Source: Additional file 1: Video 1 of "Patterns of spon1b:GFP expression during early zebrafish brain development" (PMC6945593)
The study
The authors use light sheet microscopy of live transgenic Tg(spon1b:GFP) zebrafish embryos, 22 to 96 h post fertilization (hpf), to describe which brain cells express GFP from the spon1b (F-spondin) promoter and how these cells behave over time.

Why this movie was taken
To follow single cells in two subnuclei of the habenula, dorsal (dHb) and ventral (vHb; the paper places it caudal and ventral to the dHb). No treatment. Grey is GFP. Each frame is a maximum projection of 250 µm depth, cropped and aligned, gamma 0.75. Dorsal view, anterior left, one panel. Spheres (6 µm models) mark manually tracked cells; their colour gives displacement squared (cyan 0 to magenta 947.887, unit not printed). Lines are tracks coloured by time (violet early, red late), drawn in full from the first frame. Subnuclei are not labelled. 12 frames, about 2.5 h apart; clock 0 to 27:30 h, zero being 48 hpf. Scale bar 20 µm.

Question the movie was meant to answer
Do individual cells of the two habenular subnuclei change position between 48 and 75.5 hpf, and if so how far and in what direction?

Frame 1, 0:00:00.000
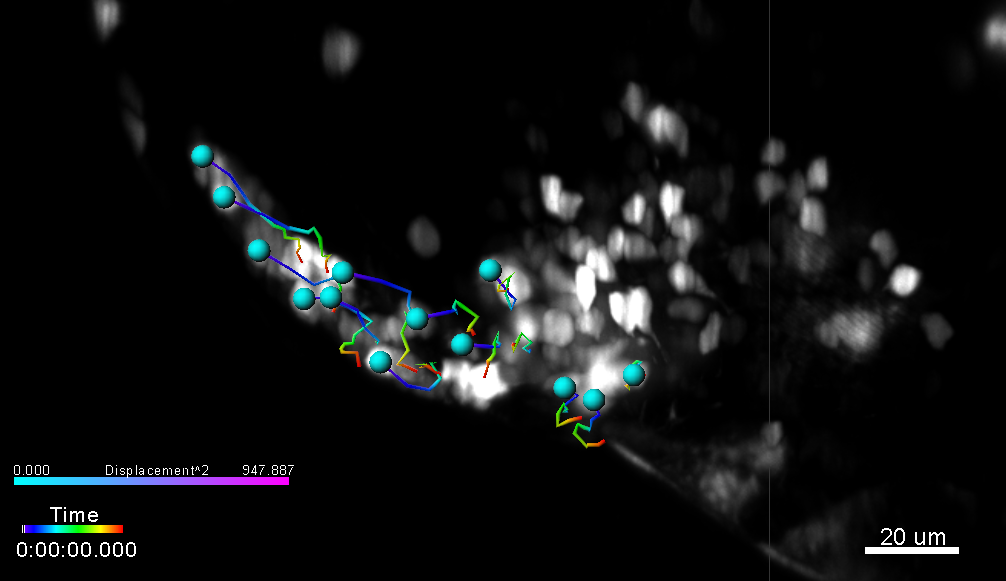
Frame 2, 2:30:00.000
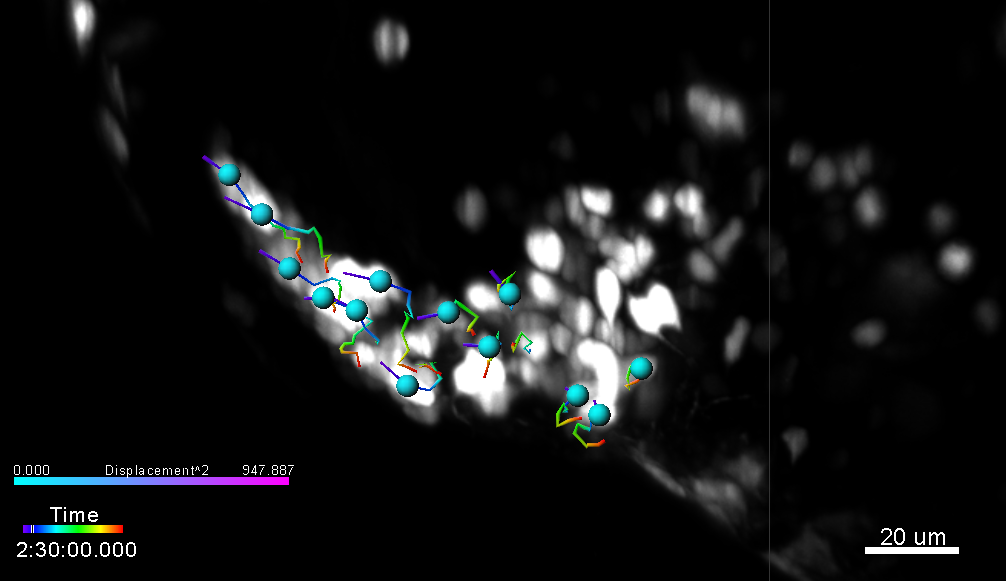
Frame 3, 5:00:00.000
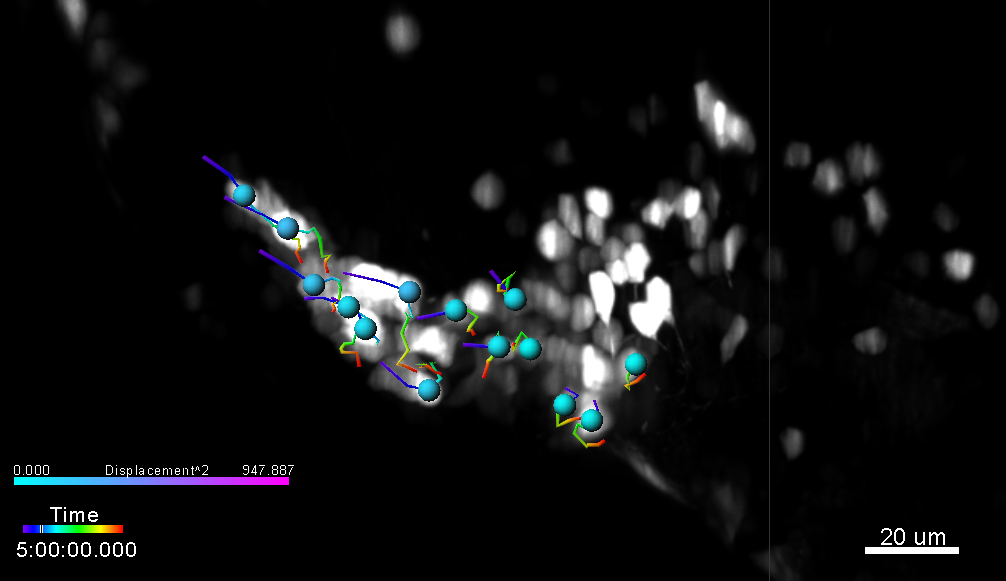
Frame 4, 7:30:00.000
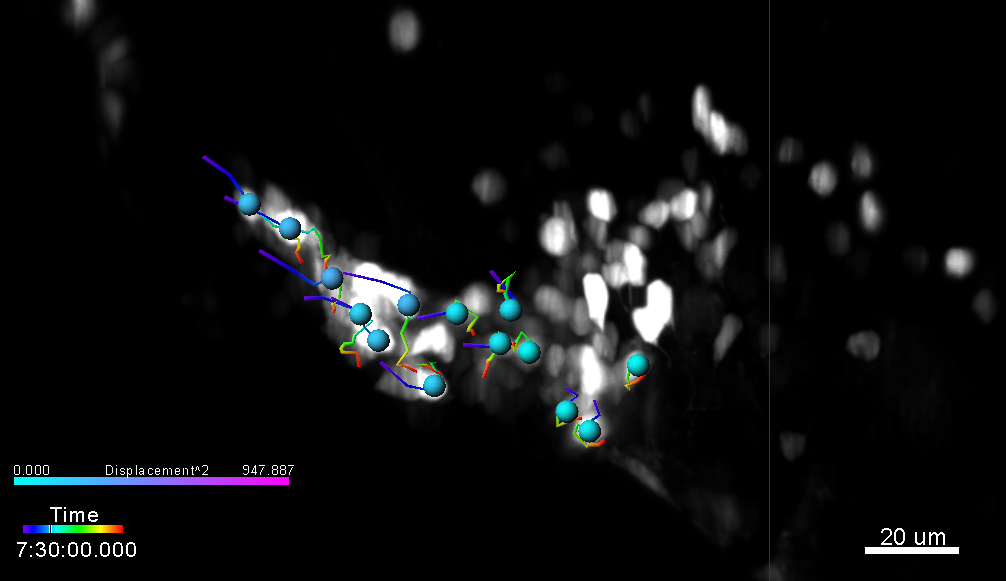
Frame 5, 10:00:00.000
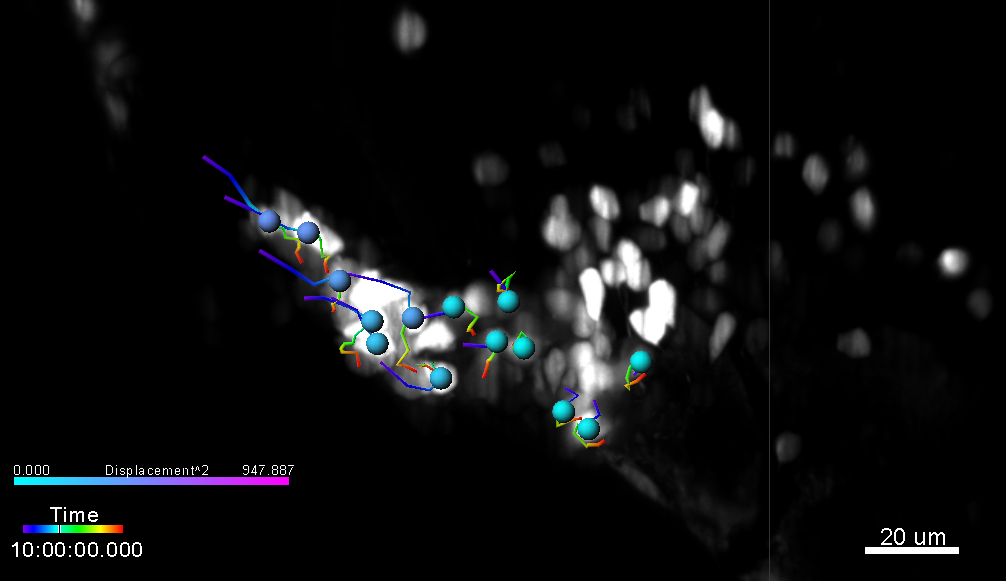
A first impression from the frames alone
The groups converge early, then hold their distance while the band shortens. Frames: by eye, the centre of the seven band spheres lies about 70 µm from the centre of the three caudal spheres at 0:00, about 65 at 2:30, 58 at 5:00 and 54 at 10:00, then stays near 54 to 27:30. The band's own length keeps falling after 10:00, from about 49 to 38 µm. Nearly all the closure comes from the band moving caudally, while the trio hardly moves rostrally. A centre-to-centre distance ignores uniform frame drift and in-plane rotation. Established: vHb cells are reported about 40 µm from the dHb at 48 hpf and later lie beside it. Here the band-end-to-trio gap also starts near 39 µm. Inference: in this window the subnuclei may come together mainly by dHb displacement, followed by a separate condensation phase.

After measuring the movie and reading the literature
Habenula groups near in projection, not proven 3D
In this flattened movie of one embryo, all seven tracked dorsal habenula cells come nearer to three tracked ventral cells in the first 10 hours and then, on average, stop, but depth was not tracked, part of the early shift is shared by cells outside the habenula, and the paper's depth colours suggest the groups separate in depth at the same time.

What cannot be tested comes first: whether the two parts of the habenula approach each other in three dimensions. The movie is flat, shows one side of one embryo, and the paper has no other movie.

In the plane, the first reader's numbers are right. Segmenting every sphere gives a centre-to-centre distance of 70.2 µm at 0 h, 58.9 at 5 h, 55.1 at 10 h and then 53-56 µm. By 10 h, 7 of 7 dorsal cells are nearer the ventral trio, and 3 of 3 trio cells show the same curve. The dorsal band shortens from 58 to 38 µm. Two points narrow the story. Most closure is over by 5 h and shortening starts at 5-7.5 h, so the phases overlap. The plateau is an average: afterwards 3 of 7 dorsal cells still approach and 4 of 7 recede. Identities are supported by matching mean displacements, 21.9 and 6.0-6.3 µm against the plotted 22 and 6.

The meaning is weaker. In the first interval, 5 of 7 unmarked landmark regions move further caudally than the band (two of these five match weakly), and 2 of 7 move about as far. Which group moved therefore depends on the reference. This accounts for at most a third of the closure. From 2:30 to 10 h, 5 of 5 tectal regions are steady along the axis and the band moves 8 µm, so some movement of the dorsal habenula remains; against the two midline cells it is 4 µm. Later landmarks disagree with one another.

Depth is the larger problem. Sphere colour follows flat displacement squared almost exactly (r = 0.9999), so the tracks carry no depth. In Fig. 3 the two groups have similar depth at 48 hpf, but differ in all five later panels. Read by eye, this would raise the 3D distance from about 73 to 86 µm; with half that scale it would fall from 71 to about 65. So a 3D approach is neither shown nor excluded. The paper's own final distance of about 14 µm does not match my projected 55 µm, and I cannot explain it.

The paper already reports the compaction, the greater dorsal displacement and the nearly static ventral cells. Beretta and colleagues reported about 40 µm separation at 48 hpf and later adjacency, attributed to ventral precursors. What is left is an unplotted in-plane time course; its cause, whether migration, growth or sample movement, is untested.

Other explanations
1. True 3D approach driven mainly by dHb displacement, then condensation (first reader). For: band moves 7.3-9.5 µm caudally against 5 of 5 tectal regions in frames 2-5 (4.3 against 2 of 2 midline cells), trio -0.4 to -2.6 against tectum. Against: depth separation in Fig. 3; shared shift in frames 1-2; shortening overlaps closure. About 18%.
2. vHb moves rostrally towards a nearly stationary dHb. For: in frames 1-2, relative to 5 of 7 landmarks, trio moves -8 to -11 µm and band -4 to -6.5; relative to midline cells in frames 2-5, trio -5.5. Against: relative to 2 of 7 (central, upper tectum) trio only -3 and band +1 to +2; in frames 2-5 the trio is nearly steady against 5 of 5 tectal regions. About 12%.
3. Tracking or sphere-placement error. Against: 7 of 7 and 3 of 3 cells agree; result robust to choice of ventral set. About 5%.
4. Tilt alone explaining the band's shortening. Against: length falls 58 to 38 µm and the nucleus rounds up in Fig. 3; the roughly 20 µm depth slope along the band, read by eye, would account for only a few µm. Not excluded numerically.

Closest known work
PMC6945593 (source, opened): same movie; reports dHb displacement, near-static vHb and condensation; describes a close start rather than convergence and plots no time course.
PMC3827927 (Beretta 2013, opened): nearest independent result. Thalamic cells giving rise to vHb lie about 40 µm (2D) from dHb neurons at 48 hpf, and the most anterior later lie adjacent. Differs: attributes arrival to vHb precursors still travelling; no distance curve in the passages read.
PMC4164515 (opened in part): separate dHb and vHb progenitors; nothing on relative movement in the passages read.
Left as new: only an unplotted in-plane time course from one embryo.

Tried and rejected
- Alternative ventral groupings and dropping single trio cells: curve shape unchanged.
- Bootstrap over cells: cell choice does not create the effect.
- Uniform drift: cannot change a centre-to-centre distance; motion was also not uniform.
- Check of the landmark matching: on the trio box it returned (+6, +10) px for frames 1-2, against (+8, +6) px from the spheres, an error of about 1 µm. For frames 2-5 it returned (-16, +4) px against (-8, +8) from the spheres, about 2 µm off.
- Posterior tectum matches for frames 1-2 were weak (0.43-0.54); an edge-line match (0.22-0.38) was discarded.
- Later landmarks: they disagree with each other by up to 9 µm along the axis, so they cannot say which group moved in the plateau phase; some matches fell to 0.51-0.60.
- Rigid pitch as sole cause of the landmark shifts: not ordered by depth colour.
- Fig. 3 hues could be read only by eye; no stack was available.

